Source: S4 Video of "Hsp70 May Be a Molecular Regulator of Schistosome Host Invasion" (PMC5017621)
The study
The authors add small molecules that act on Hsp70, and other compounds, to cercariae of Schistosoma mansoni (NMRI strain), the free-swimming, tailed larvae that infect humans through the skin, and film them to ask whether Hsp70 has a role in their behaviour.

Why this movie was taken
It compares doses of PES (2-phenylethynesulfonamide, an Hsp70 inhibitor) with the solvent control; no host signal is listed among the treatments. Four labelled panels: 0.5% DMSO (top left), PES 50 µM (top right), 150 µM (bottom left), 250 µM (bottom right). Plain light microscopy of culture wells, no fluorescent marker, 10× view, focused on the well bottom, so animals higher in the water are out of focus or unseen. Clips at about 2, 10 and 20 min, then 1, 2, 3, 4 and 22 h after treatment are joined; the printed clock (bottom right) gives the time. The camera was set to 60 frames per second. No scale bar.

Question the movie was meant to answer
Do the position, movement and form of the cercariae differ between control and PES, and does any difference depend on dose and time?

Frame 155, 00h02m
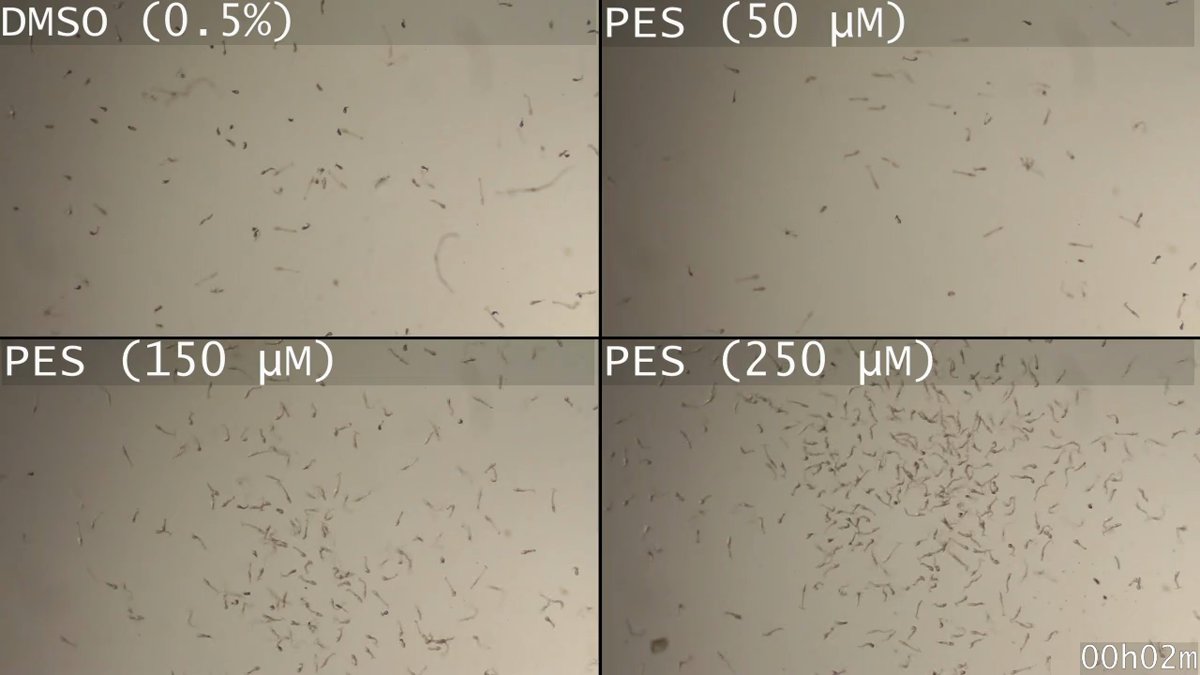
Schistosome cercariae are non-feeding larvae living on stored glycogen. Each has a muscular body, with suckers and gland cells for entering skin, and a forked tail whose striated muscle beats to drive swimming. They normally alternate bursts of swimming, mostly tail-first and upward, with passive sinking, which keeps many of them up in the water. Host skin lipids switch them to attaching, creeping and penetrating, and the tail is then shed. No host signal is listed here, so the test is whether PES, which disturbs Hsp70's handling of its client proteins, changes this free-swimming state by itself.

Two minutes in, the populations already differ by dose. With DMSO or 50 µM PES, the larvae near the bottom are sparse and scattered; several are blurred, as expected of animals moving or lying above the focal plane. At 150 µM, many more lie in focus on the bottom, and at 250 µM they form a dense central crowd of elongated, bent animals, many with tails apparently still attached. The larvae have probably sunk or swum down within minutes, too fast to need new gene expression. Unequal loading could contribute, and a single still cannot separate paralysis from active bottom-dwelling, or show that Hsp70 is the target.

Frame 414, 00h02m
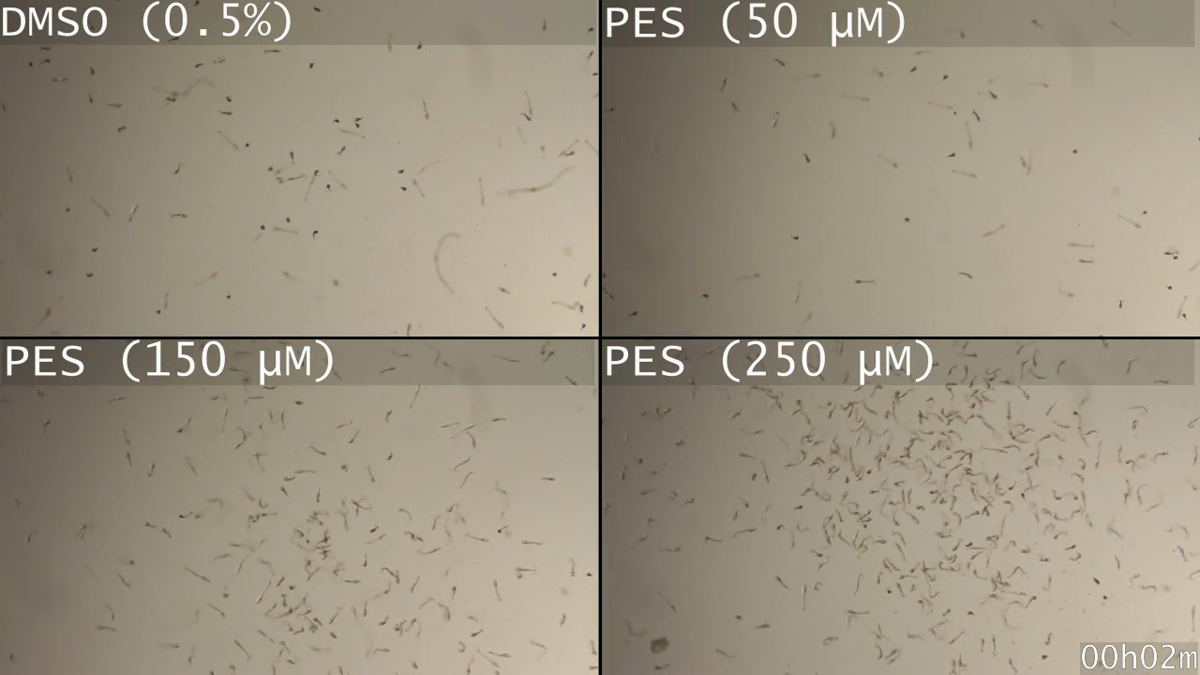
The larvae at 150 and 250 µM PES are not paralysed. Over what is probably only a few seconds, individuals in the 250 µM crowd keep changing their bend, direction and place. Neighbours turn independently, which the drift of limp bodies in a current would not explain. Nerve and muscle must therefore still be working, so the bottom-dwelling I left open earlier now looks active rather than a collapse. Yet the crowd neither disperses nor thins clearly, so the larvae writhe or swim locally without leaving the bottom. PES has probably altered the pattern of motor activity rather than stopped it, though whether they creep on their suckers or beat their tails is unresolved.

In DMSO and 50 µM PES, larvae stay sparse. Some shift between samples, while a few straight, blurred ones barely move, consistent with normal pauses between swimming bursts. No wave of tail shedding is evident at the high doses, so full commitment to penetration is not shown.

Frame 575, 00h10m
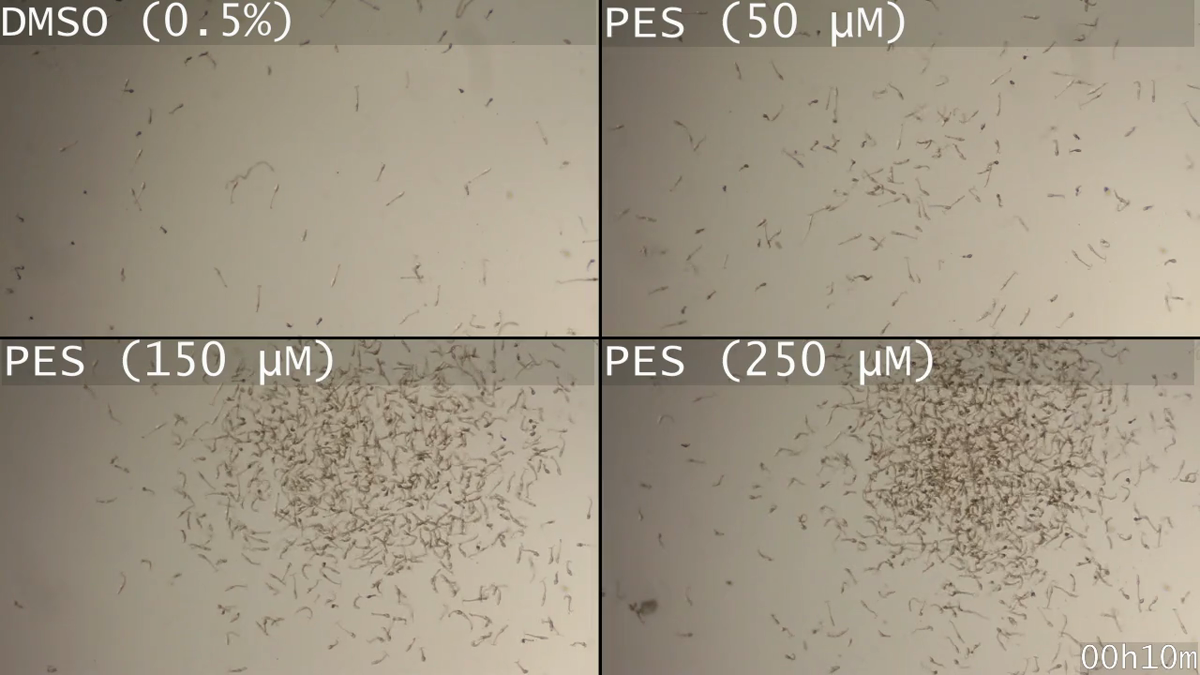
Larvae keep leaving the water column for the bottom, and PES dose appears to set how fast. By 10 minutes the 150 µM larvae have gone from a loose scatter to a dense crowd, and the 250 µM crowd is tighter, with overlapping animals. Larvae at 50 µM, which matched the control at 2 minutes, now form a loose group resembling 150 µM earlier. DMSO larvae remain sparse, so settling with time or solvent alone does not explain this. Unequal loading is now a weaker explanation, because numbers rise within the treated wells.

A graded delay fits the drug building up in each larva until upward swimming fails or gives way to bottom-dwelling, though Hsp70 need not be the target. Crowding in one patch could reflect well shape or currents carrying sinking larvae together, rather than attraction between them. Many larvae at 150 µM are bent and still have tails, so mass tail shedding is still not evident. This comparison does not show whether their movement has slowed.

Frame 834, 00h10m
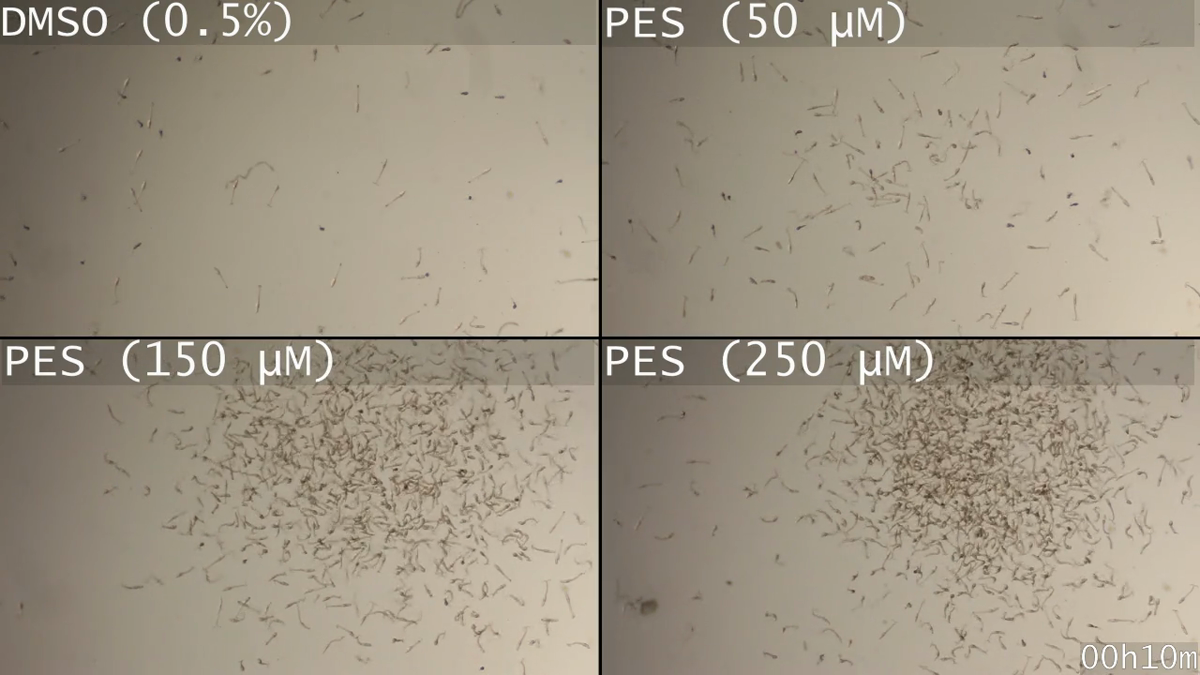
Larvae at 150 and 250 µM PES are still motile at 10 minutes, which answers the question left open: settling has not ended in paralysis. Over about four seconds nearly every larva there changes bend or heading, independently of its neighbours. The packed centre at 250 µM loosens slightly, but neither crowd spreads or shrinks. Such mixing within a steady outline fits self-propelled larvae jostling along the bottom and argues against strong mutual adhesion at this stage. The fine packing I noted at 250 µM is therefore partly a passing state.

Nerve and muscle evidently still drive bending, but few larvae get clear of the bottom. Probably PES leaves contraction intact while disrupting the coordinated tail beating needed for upward swimming; individual beats cannot be resolved here. At 50 µM most larvae also shift within their loose group, and only about one in six rests in place. DMSO larvae remain sparse, and about half of them rest. Restlessness therefore already reaches the lowest dose.

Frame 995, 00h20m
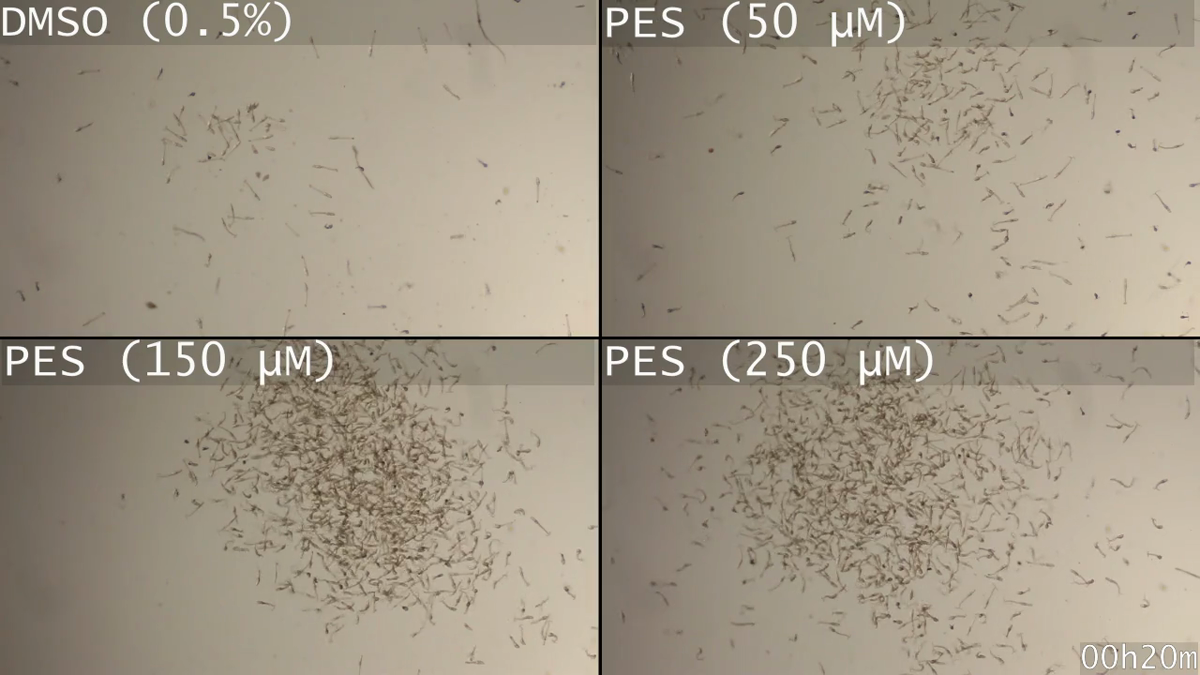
Settling has probably neared its ceiling at the two higher PES doses, while larvae at lower exposure are still arriving. By 20 minutes the 150 µM crowd is as compact as the 250 µM crowd was at 10, and the 250 µM crowd is looser without having grown. Most larvae in those wells are probably already down, so density no longer ranks the doses. At 50 µM, the loose group has gathered into a denser patch.

Some DMSO larvae now lie in a small group too, yet the number near the bottom is no higher than at 2 minutes. The control has gathered rather than settled in bulk, so the large descent still belongs to the PES wells. A patch in the control does favour well shape or currents, rather than a drug-induced attraction, as the cause of gathering.

Posture still separates the extremes: control larvae are mostly straight, as in resting cercariae, whereas many at 150 and 250 µM are bent, often with tails attached. That fits disturbed neuromuscular control, though this comparison cannot show how vigorously they move.

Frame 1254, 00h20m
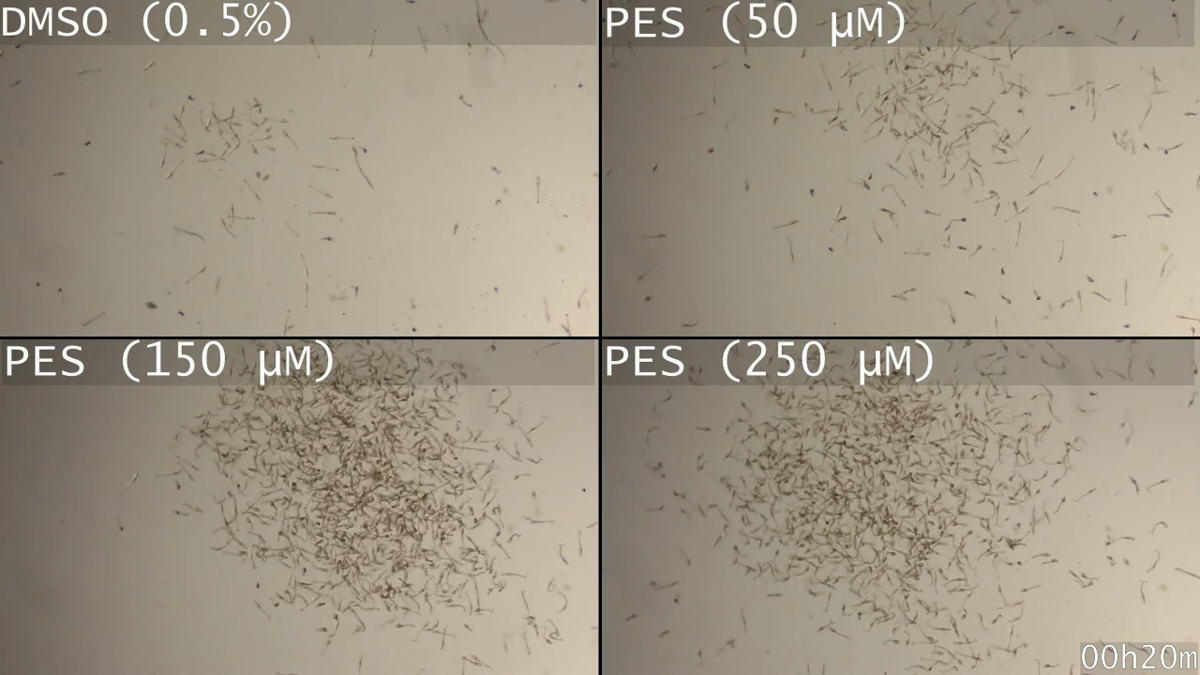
At 20 minutes, lying on the bottom means different things in different wells. Most of the small DMSO group is resting: over about four seconds roughly three in five control larvae keep the same place, angle and straight shape, while scattered, short-looking ones around them change position, as expected of swimmers. This is the normal alternation of pauses and bursts. At 150 and 250 µM PES, nearly the whole crowd stays restless, with neighbours changing bend and heading and the dense patches continually rearranging, yet no clear net loss from the bottom.

These larvae therefore have working muscle but seem to have lost the quiet pause as well as effective upward swimming. PES probably disturbs the control of motor activity, either directly or as irritation or stress. Sustained movement would also burn glycogen faster, though that is a guess. At 50 µM only about one larva in five holds still, so the pause is largely lost there too, although these larvae stay straighter. Loss of rest thus appears at a lower dose than obvious bending.

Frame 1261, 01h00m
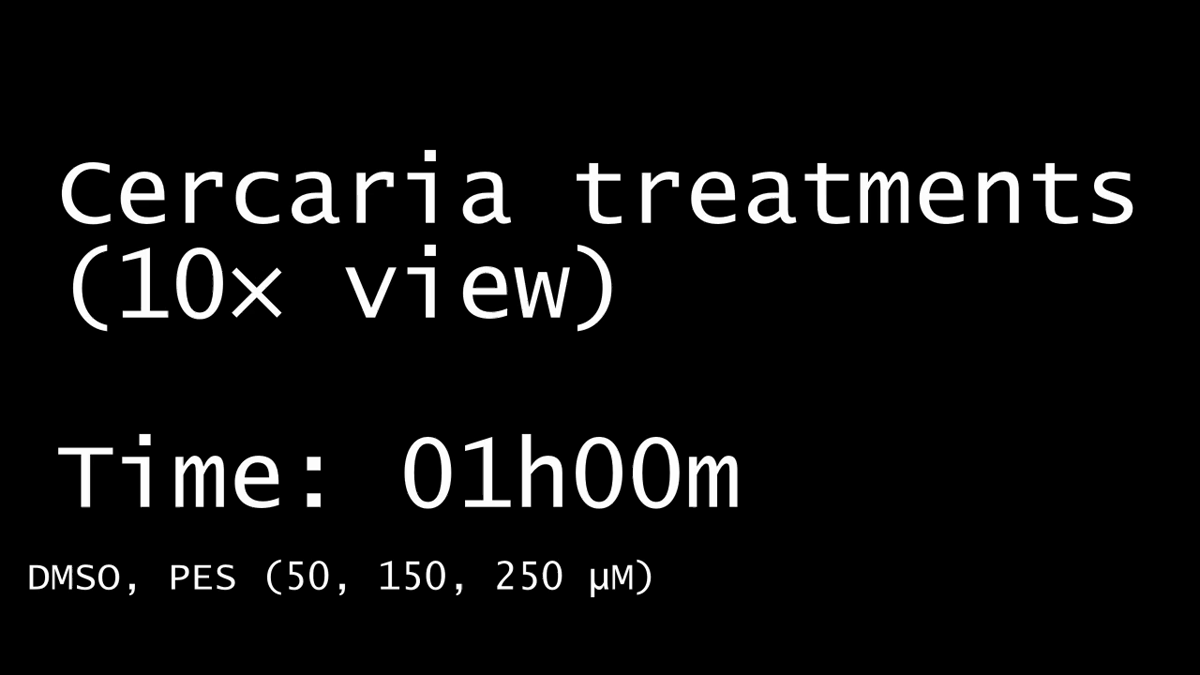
The larvae cannot be followed over these 40 minutes: this is only a title card introducing the 1-hour clip, so it says nothing about whether any well has changed. When last seen, most larvae at 150 and 250 µM PES were bent and restless on the bottom, many with forked tails still attached.

The gap matters because slower processes now have time to act. An hour is probably long enough for unfolded client proteins to build up if PES does block Hsp70, for a stress response to begin, and for sustained writhing to draw on glycogen. If the high-dose larvae are still writhing, PES has probably misdirected motor control without exhausting it. Stillness would suggest fatigue or toxicity, and a return to the water column would mean the effect is reversible. Detached tails would point to partial transformation or damage. Whichever appears, its onset within the gap will be unknown.

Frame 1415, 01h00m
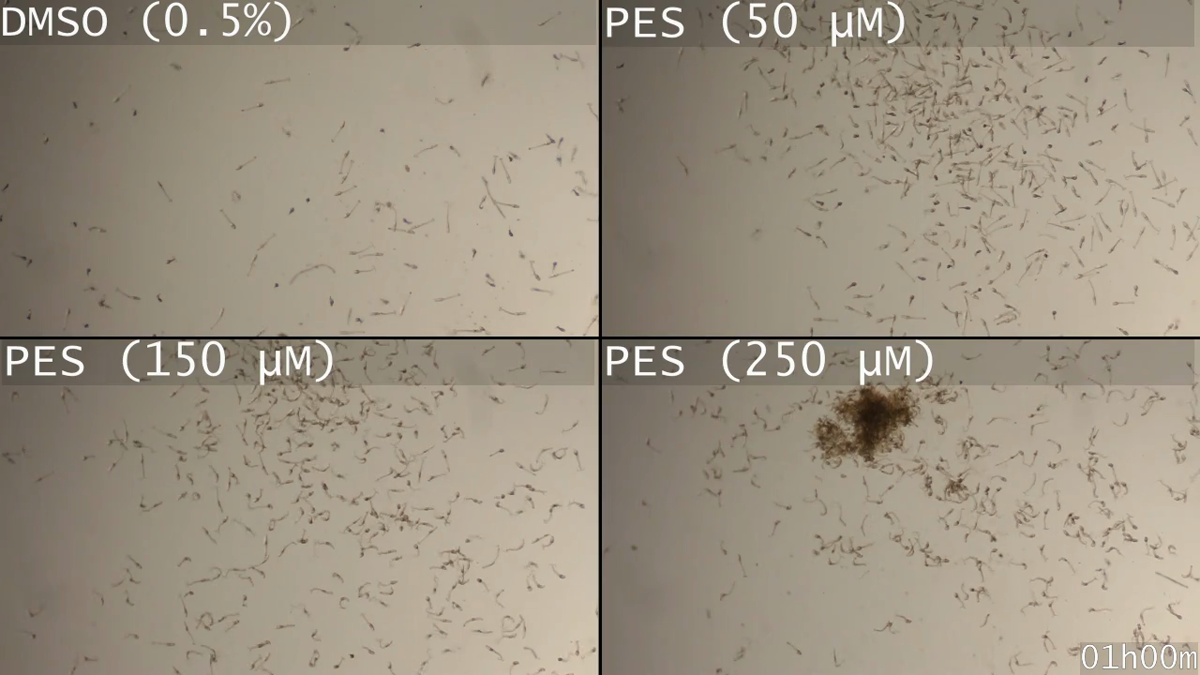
By 1 hour the larvae at 250 µM PES have begun to cling together: many are packed into one dark, compact mass, with smaller knots of curled larvae nearby. Adhesion, which looked unlikely at 10 minutes, therefore develops with longer exposure. Thin, tail-like threads project from the rim of the mass. In a closer film of this dose from the same study, clumps at 30 minutes have bodies packed inward and tails radiating free, so larvae probably stick by their bodies rather than by hooked tail forks. Sticky gland mucus or an altered surface coat could bind them, but no secretion is visible here. Swirling or handling may have helped gather them. At 150 µM the larvae are similarly bent but mostly separate, so the two highest doses now differ.

At 50 µM a large crowd has settled, yet most larvae are straight, like controls. Settling therefore seems to need less PES than abnormal bending, so the two effects are separable. DMSO larvae remain scattered and mostly straight. Many larvae outside the mass still carry tails, arguing against wholesale transformation. Whether the high-dose larvae still writhe is unknown from this first view.

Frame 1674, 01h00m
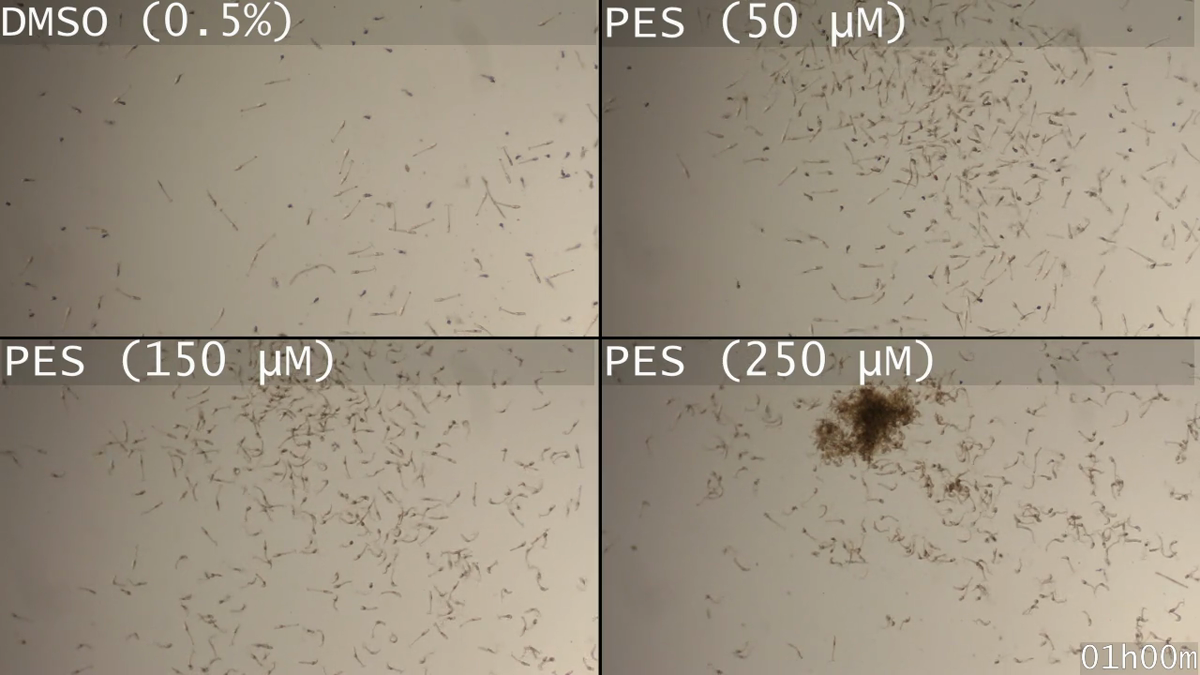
At 1 hour the larvae still have working muscle in every well, but at 250 µM PES bending no longer carries them far. Over about four seconds, many free larvae there change their curl while staying near the same spot, and the mass and smaller knots hold their place and outline. The mass is therefore a stable entanglement or adhesion, not a passing crowd like the one at 10 minutes. Whether the larvae inside it still move cannot be resolved. At 150 µM, bent larvae rearrange more freely, so the dose effect now shows in travel as well as clumping. Failing tail propulsion, fatigue or sticking to the well bottom could each explain this.

At 50 µM the larvae look like controls but do not behave like them: straight and tailed, they keep shifting place and heading, and only about one in six holds still, against nearly half in DMSO. Yet the crowd does not clear. Their tail propulsion evidently works, so this dose seems to shorten the pause and turn swimming into travel along the bottom rather than upward.

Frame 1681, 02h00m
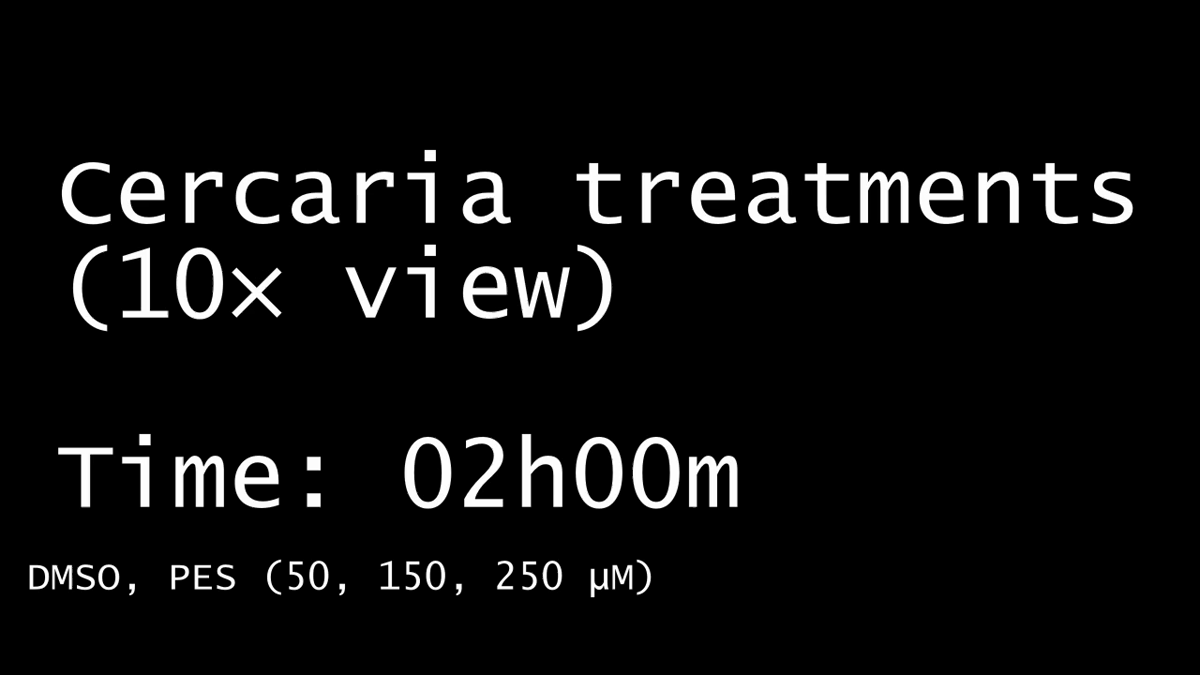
The larvae are out of sight for this hour: only the title card for the 2-hour clip is shown, so nothing can be said yet about change in any well. At last view, 250 µM PES larvae were curled and partly bound into one mass, 150 µM larvae were bent but mostly separate, and 50 µM larvae were settled yet mostly straight, like the scattered controls.

The next clip can test whether the lower doses are simply slower. If drug or damage builds up in each larva, 150 µM larvae should begin to clump and 50 µM larvae to bend. If each dose instead has its own ceiling, the wells should keep their present differences. The mass at 250 µM has been seen to hold for only seconds. If it persists or grows, that would favour lasting adhesion or tangling; if it loosens, the larvae inside can probably still work free.

